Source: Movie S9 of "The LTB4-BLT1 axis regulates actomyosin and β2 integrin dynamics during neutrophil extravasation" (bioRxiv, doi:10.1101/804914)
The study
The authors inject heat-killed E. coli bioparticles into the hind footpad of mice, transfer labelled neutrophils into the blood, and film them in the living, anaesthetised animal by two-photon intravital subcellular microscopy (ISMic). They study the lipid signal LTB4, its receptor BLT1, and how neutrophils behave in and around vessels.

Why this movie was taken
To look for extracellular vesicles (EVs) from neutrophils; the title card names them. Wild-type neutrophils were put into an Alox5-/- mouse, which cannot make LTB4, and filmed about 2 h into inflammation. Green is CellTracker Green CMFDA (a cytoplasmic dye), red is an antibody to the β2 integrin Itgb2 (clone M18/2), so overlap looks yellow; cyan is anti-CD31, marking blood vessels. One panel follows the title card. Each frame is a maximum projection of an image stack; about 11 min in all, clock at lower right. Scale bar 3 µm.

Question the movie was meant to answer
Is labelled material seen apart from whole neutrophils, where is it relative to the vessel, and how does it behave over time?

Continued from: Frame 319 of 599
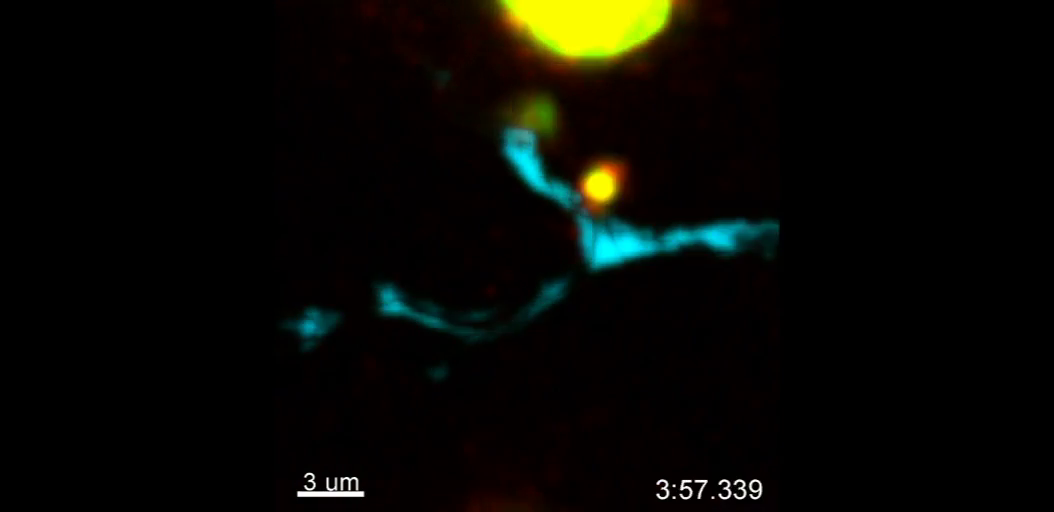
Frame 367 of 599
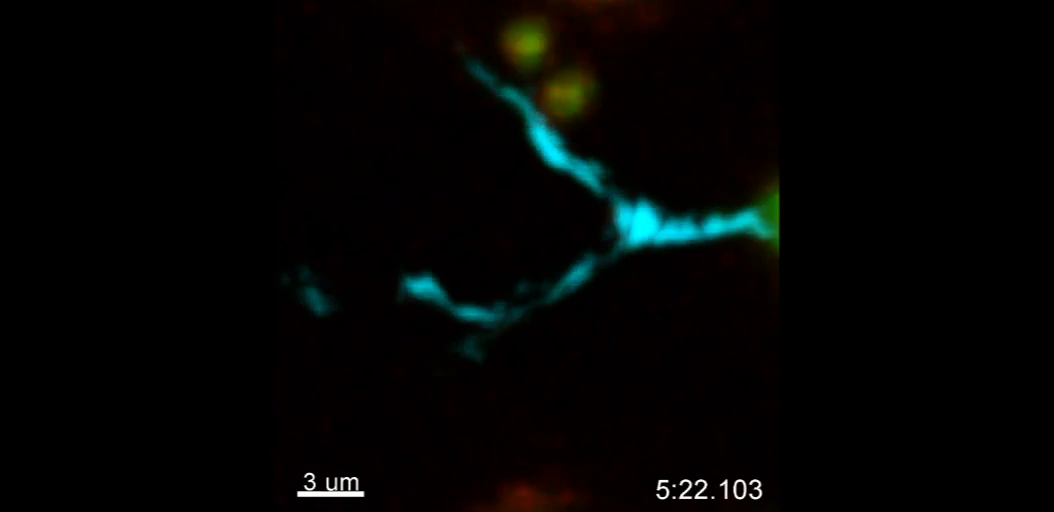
A second double-labelled body has joined the first beside the endothelium. The first is single and about 2 µm across through 4:56. At 5:05 an equally bright lobe lies on its side away from the CD31 arm; by 5:13 the two are separating, and by 5:22 they lie about 3 µm apart, centre to centre, with no visible bridge. One stays at the old site against the arm; the other now lies near the arm's end. If that is the new lobe, it moved past its neighbour at up to 0.3 µm/s, far slower than free flow, as rolling on the wall would allow.

Total CMFDA and Itgb2 rise about 1.6-fold, and each body is nearly as bright and large as the original. Simple halving therefore fits poorly; arrival of a second body, or two previously overlapping in depth, fits better, and an unfolding lobed fragment is less likely. The first neutrophil has meanwhile withdrawn from view, beyond what tissue drift explains, so it is not visibly pinching them off.

The bright body at the fork is gone by 4:22, so it was no stable deposit. CMFDA-rich, Itgb2-poor donor cells appear across the vessel only at 4:56, fitting rapid passage or a depth change; another touches the far CD31 arm at 5:22.

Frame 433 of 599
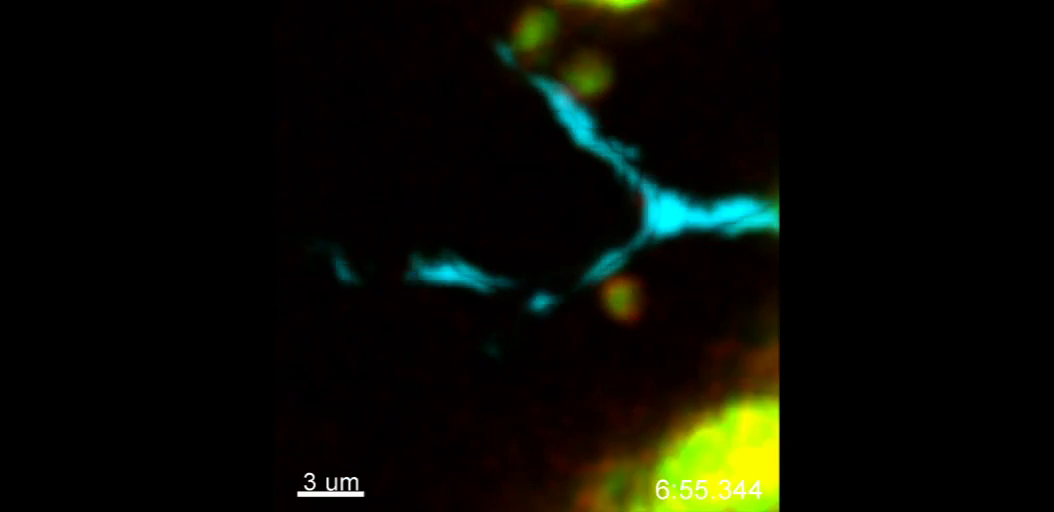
A third double-labelled body has settled against the endothelium, on the lower CD31 arm across the fork from the original pair. It is absent at 5:39 and present 8.5 s later, without a trail; the nearest leukocyte-like signal on that side is a dim patch over 8 µm away. It probably arrived already separate, although a cell process entering from another depth remains possible. It first lies up to 1 µm off the arm, creeps about 1.4 µm toward the fork and the wall by 6:21 (2–3 µm/min), then stays nearly in place through 6:55. That slowing fits capture after rolling, and an Itgb2-rich focus facing the wall, clearest at 6:21, suggests integrin-mediated adhesion without proving it.

The original pair remains about 3 µm apart beside its own arm, supporting two separate bodies.

Two Itgb2-rich bodies pass quickly: one under 2 µm across, with little CMFDA, lies away from the vessel only at 6:29, and one with extensions on both sides of the CD31 arm beyond the fork appears only at 6:38, so it may lie over the vessel rather than cross it. A neutrophil nears the pair from 6:21; others appear beyond the lower arm at 6:46 and 6:55, too late to have shed the third body where it now sits.

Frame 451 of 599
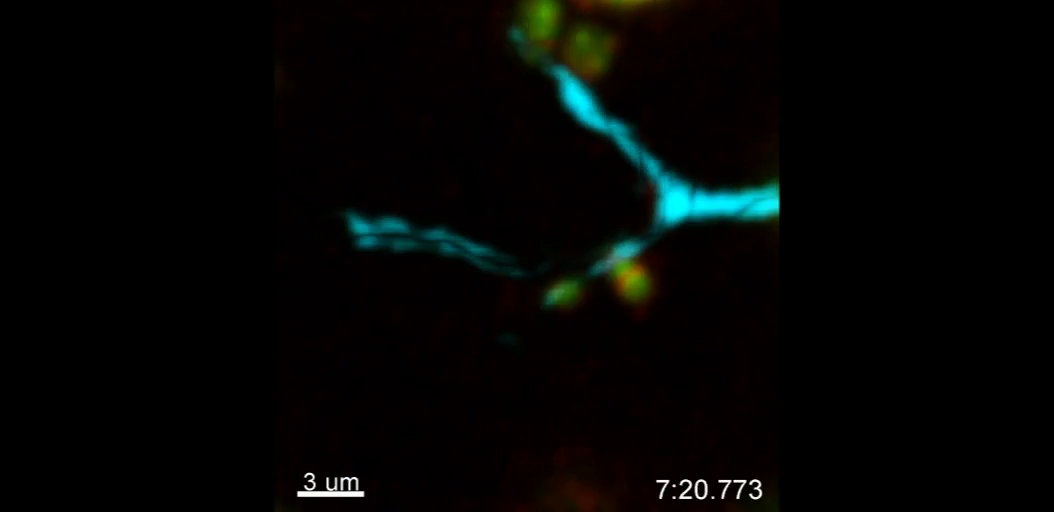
The third double-labelled body keeps its hold beside the lower CD31 arm, and by 7:20 a fourth donor body joins it. The third shifts less than 0.5 µm relative to the fork. Its Itgb2 concentrates toward the wall at 7:12; by 7:20 the body elongates and a CMFDA-rich tip overlaps CD31. A soft, cytoplasm-filled fragment spreading at an adhesive contact could do this, as could rotation.

The fourth body, about 1.7 µm long and poorer in Itgb2, overlaps CD31 about 3 µm away. With no visible bridge and no shrinkage of the third, splitting is unlikely; capture from flow or a modest depth change is likelier. The neutrophil opposite vanished by 7:03, leaving no trail, so shedding by it is unsupported. The original pair persists, now about 2.5 µm apart.

CD31 along the lower arm resolves into strands under 1 µm apart, too close for a capillary lumen. Overlapping endothelial junctions, meeting at a three-cell corner, now seem likelier.

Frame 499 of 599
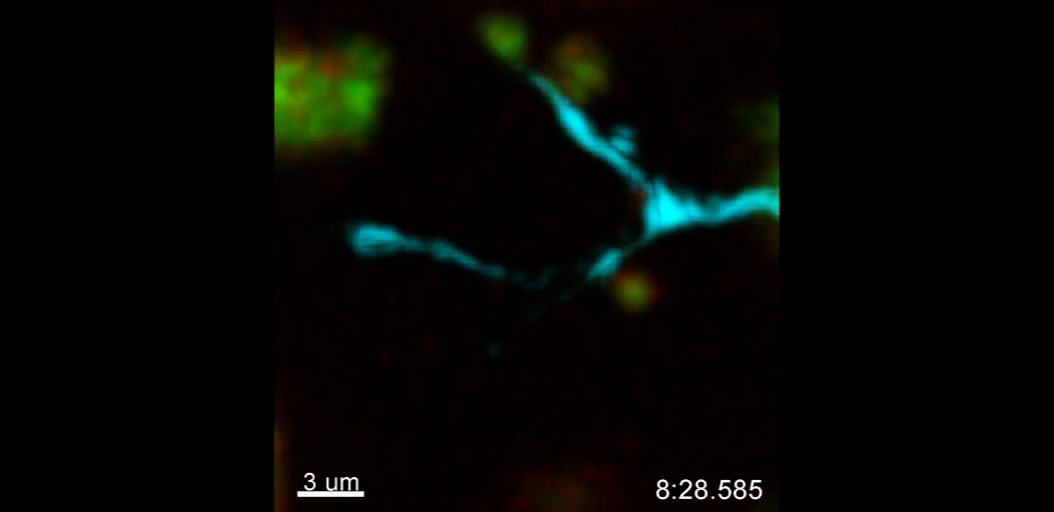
The third double-labelled body remains held at the lower endothelial arm for the whole 68 s, while the fourth is gone by 7:29. That contrast fits a firmer hold on the third and only brief contact by the fourth, though a depth change could hide the fourth. The third rounds up and stays within about 1 µm of the same site. Its wall-facing Itgb2 focus is clear through 7:54, then fades by 8:28 as Itgb2 and CMFDA overlap more evenly; integrin redistribution, rotation or depth could explain this.

The original pair outlasts the departure of the nearby neutrophil from view, further supporting their independence. Their spacing widens from about 2.4 to 3.8 µm between 8:11 and 8:28, mainly as the outer body shifts beyond the CD31 tip. No bridge is resolved.

Other donor material passes within single time points: a CMFDA-positive body about 1 µm across touches the upper arm only at 7:54, and two rounded, CMFDA-rich, Itgb2-poor bodies, one about 2.5 µm across and one larger and cut off by the field edge, appear beyond that arm only at 8:20. A large donor neutrophil enters from 8:11, too late and too distant to have shed the attached bodies at their present sites.

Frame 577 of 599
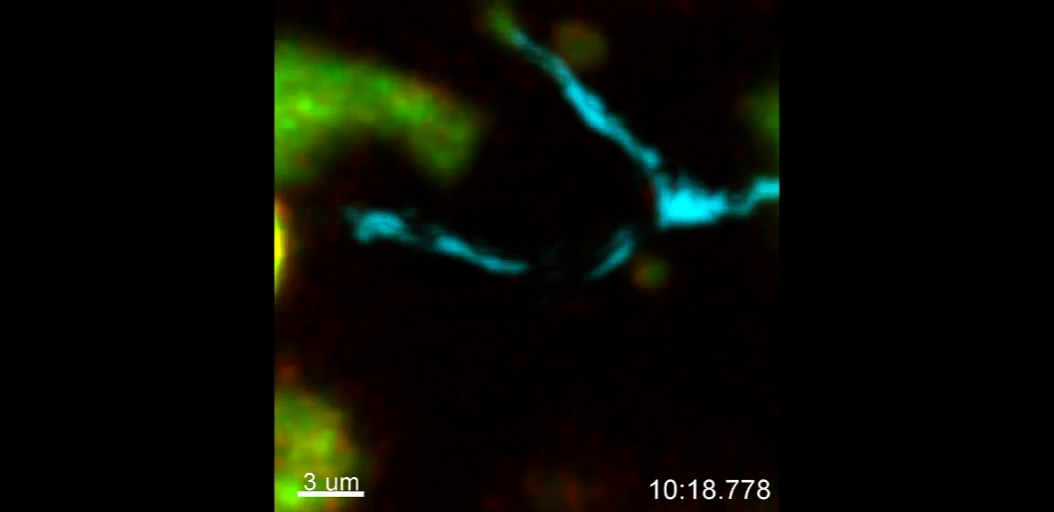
The attached bodies stay by the endothelium while a transferred neutrophil polarises and crawls nearby. Its front advances and retracts until 9:36, then lengthens by about 2.5–3 µm in 17 s into a curved, CMFDA-filled extension that holds from 9:53. At 9–10 µm/min, this fits crawling, which averages about 10 µm/min inside inflamed venules (PMC4007766), better than flow. The cell advances between the two CD31 arms; if these are junctions, it may be moving over an endothelial cell's surface, though on which side is unresolved.

The third body has now remained beside the lower arm for about 4.5 min, supporting durable adhesion or confinement. It keeps its width, about 1.4 µm at half-maximum, but dims by about a third while the crawling cell does not, so a local depth change or label loss is likelier than bleaching of the whole field. The original pair spreads further, to nearly 5 µm by 8:54–10:01, then closes to about 3.5 µm by 10:18: the outer body shifts beyond the arm's tip and back, so it is loosely held.

Two rounded, double-labelled bodies, each about 2 µm across, and a longer Itgb2-rich one appear off the lower arm only at 9:36. They may be fragments passing in flow, or tips of a cell at another depth. Another donor cell edges into view from 9:19; none is seen shedding.

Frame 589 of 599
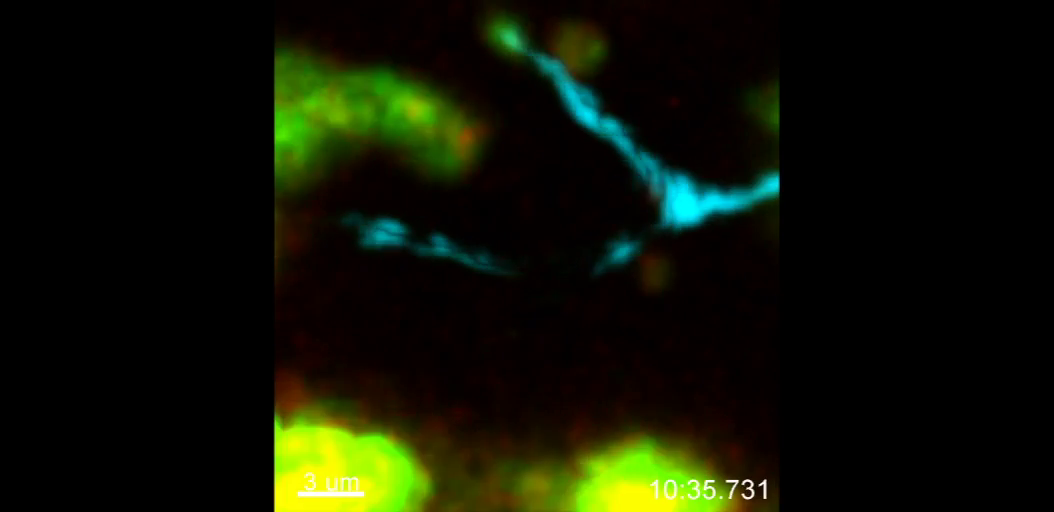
The polarised neutrophil has paused between the CD31 arms: its front gains less than about 0.5 µm in 17 s, so the earlier fast extension was a burst. The tip becomes blunter, and Itgb2-rich patches appear near it at 10:27, with a focus at the very front by 10:35. Integrin gathering at a new adhesion before the next advance could explain this, but so could overlap from another depth.

Beyond the lower arm, donor neutrophils come into view quickly. One appears by 10:27, and by 10:35 a much brighter profile occupies the area where a dimmer cell lay. The endothelium barely shifts, so arrival by flow or rolling, or a depth change, is likelier than drift.

The original pair stays about 3.5–4 µm apart at its arm. The third body also holds its site, with an Itgb2 focus against the wall at 10:27. Its CMFDA dips relative to Itgb2 at 10:35, but it dipped and recovered at 8:11 and 9:28, so rotation or depth is likelier than dye leakage. The newcomer lies over 7 µm from it, so neither shedding nor uptake is seen.

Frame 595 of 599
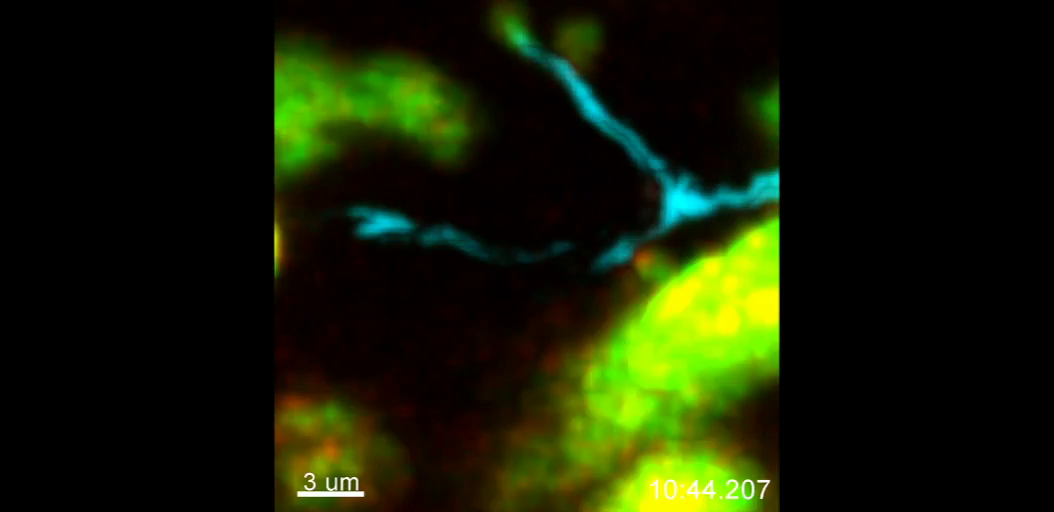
A large donor neutrophil has come up against the third double-labelled body, which it may be pressing toward the endothelium. Over 10 µm of cell appears within 8.5 s, too fast for crawling, so flow or rolling is likely. CD31 strands also come into view along the lower arm, so a modest depth change may contribute.

The third body moves just under 1 µm closer to CD31, with its Itgb2 focus facing the wall again and a CMFDA-rich part toward the neutrophil. This could be contact, early capture, a short protrusion or overlap in depth. The body was there minutes earlier, so this is not shedding by this cell. If that CMFDA is its own, the dip at 10:35 was only transient.

The polarised neutrophil's front retracts about 0.5 µm and loses its Itgb2 focus, arguing against a stable new adhesion. The bright cell beyond the lower arm gives way to a dim profile, while the original pair persists.

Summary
Inflamed endothelium captures circulating neutrophils through adhesion molecules, including β2 integrins. In this Alox5-/- host, only the transferred cells can make LTB4 from start to finish. CD31 outlines a forked endothelial structure, probably junctions meeting at a three-cell corner. From 0:51 a dim body about 2 µm across, carrying CMFDA and Itgb2, stays beside one arm, sliding about 1 µm back and forth, while a donor neutrophil approaches and retreats. A large donor neutrophil lies along the wall at 3:48 and is gone by 3:57, when a bright double-labelled body appears at the fork; that body is gone by 4:22. At 5:05 a second body appears beside the first, total label rises about 1.6-fold, and the pair persists, 2.5–5 µm apart. A third appears at the lower arm by 5:47, creeps about 1.4 µm by 6:21 and then holds its site until a neutrophil comes up against it at 10:44. Another donor neutrophil extends a front at crawling speed (9:36–9:53), then pauses. Whole neutrophils come and go quickly, by flow, rolling or depth change, while several small bodies stay for minutes.

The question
The movie answers partly. Donor-labelled bodies are seen apart from whole neutrophils, with no visible bridge and with independent movement (frames 193, 295, 367, 433, 499). They lie against or within about 1–2 µm of CD31, mainly along two arms of the fork. Some persist, shifting, changing shape and regaining contact: the first, later a pair, for about 10 minutes and the third for about 5. Others are seen at only one time point (frames 307, 451 and 549). The authors' legend describes EVs that roll and tether on the luminal surface. Slow creeping and holding fit rolling and tethering, but flattened depth leaves lumen versus tissue side unresolved. Release from a neutrophil is never seen, so "neutrophil-derived" rests on the labels, and thin tethers or out-of-plane cell parts cannot be fully excluded. LTB4 is not reported. In the companion Movie S6, a small CellTracker-labelled spot also lingers at the vessel wall for several minutes beside an Alox5-/- neutrophil, so lingering may not need donor LTB4; that is one spot.

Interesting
First, the long-lasting bodies are about 1.5 µm (third) to 2–2.4 µm (pair) wide at half-maximum, and they deform. That is at or just above the usual range for large EVs (0.1–2 µm) and within the 3 µm limit used for vesicles seen adhering to or moving along endothelium in vivo (PMC10897202). They may be large vesicles, torn tails or cytoplasmic fragments. I am fairly confident of their size and less sure of their nature. Faster, finer stacks with membrane and nuclear labels, plus electron microscopy of the same site, would test this.

Second, Itgb2 in the first and third bodies intermittently concentrates toward CD31 (frames 193, 459, 585, 595). This could mean integrin-mediated anchoring at junctions; neutrophils leaving vessels elsewhere deposit microparticles at their trailing edge, where LFA-1 is highly active (PMC6456621). Confidence is low to moderate, because rotation or depth could mimic it. Itgb2-deficient donor cells, or ICAM-1 blockade, should shorten residence if so.

Third, a faint Itgb2 spot without clear CMFDA sits in the crook of the fork in about 80% of time points, strongest at 0:25 and 3:15, and is rarely matched on the neighbouring CD31 arm. It might be a leukocyte membrane remnant, perhaps from the host, at a three-cell corner. I am fairly confident that the signal is real and unsure what it is. An isotype-control antibody, labelled host neutrophils and Itgb2-deficient hosts would test it.

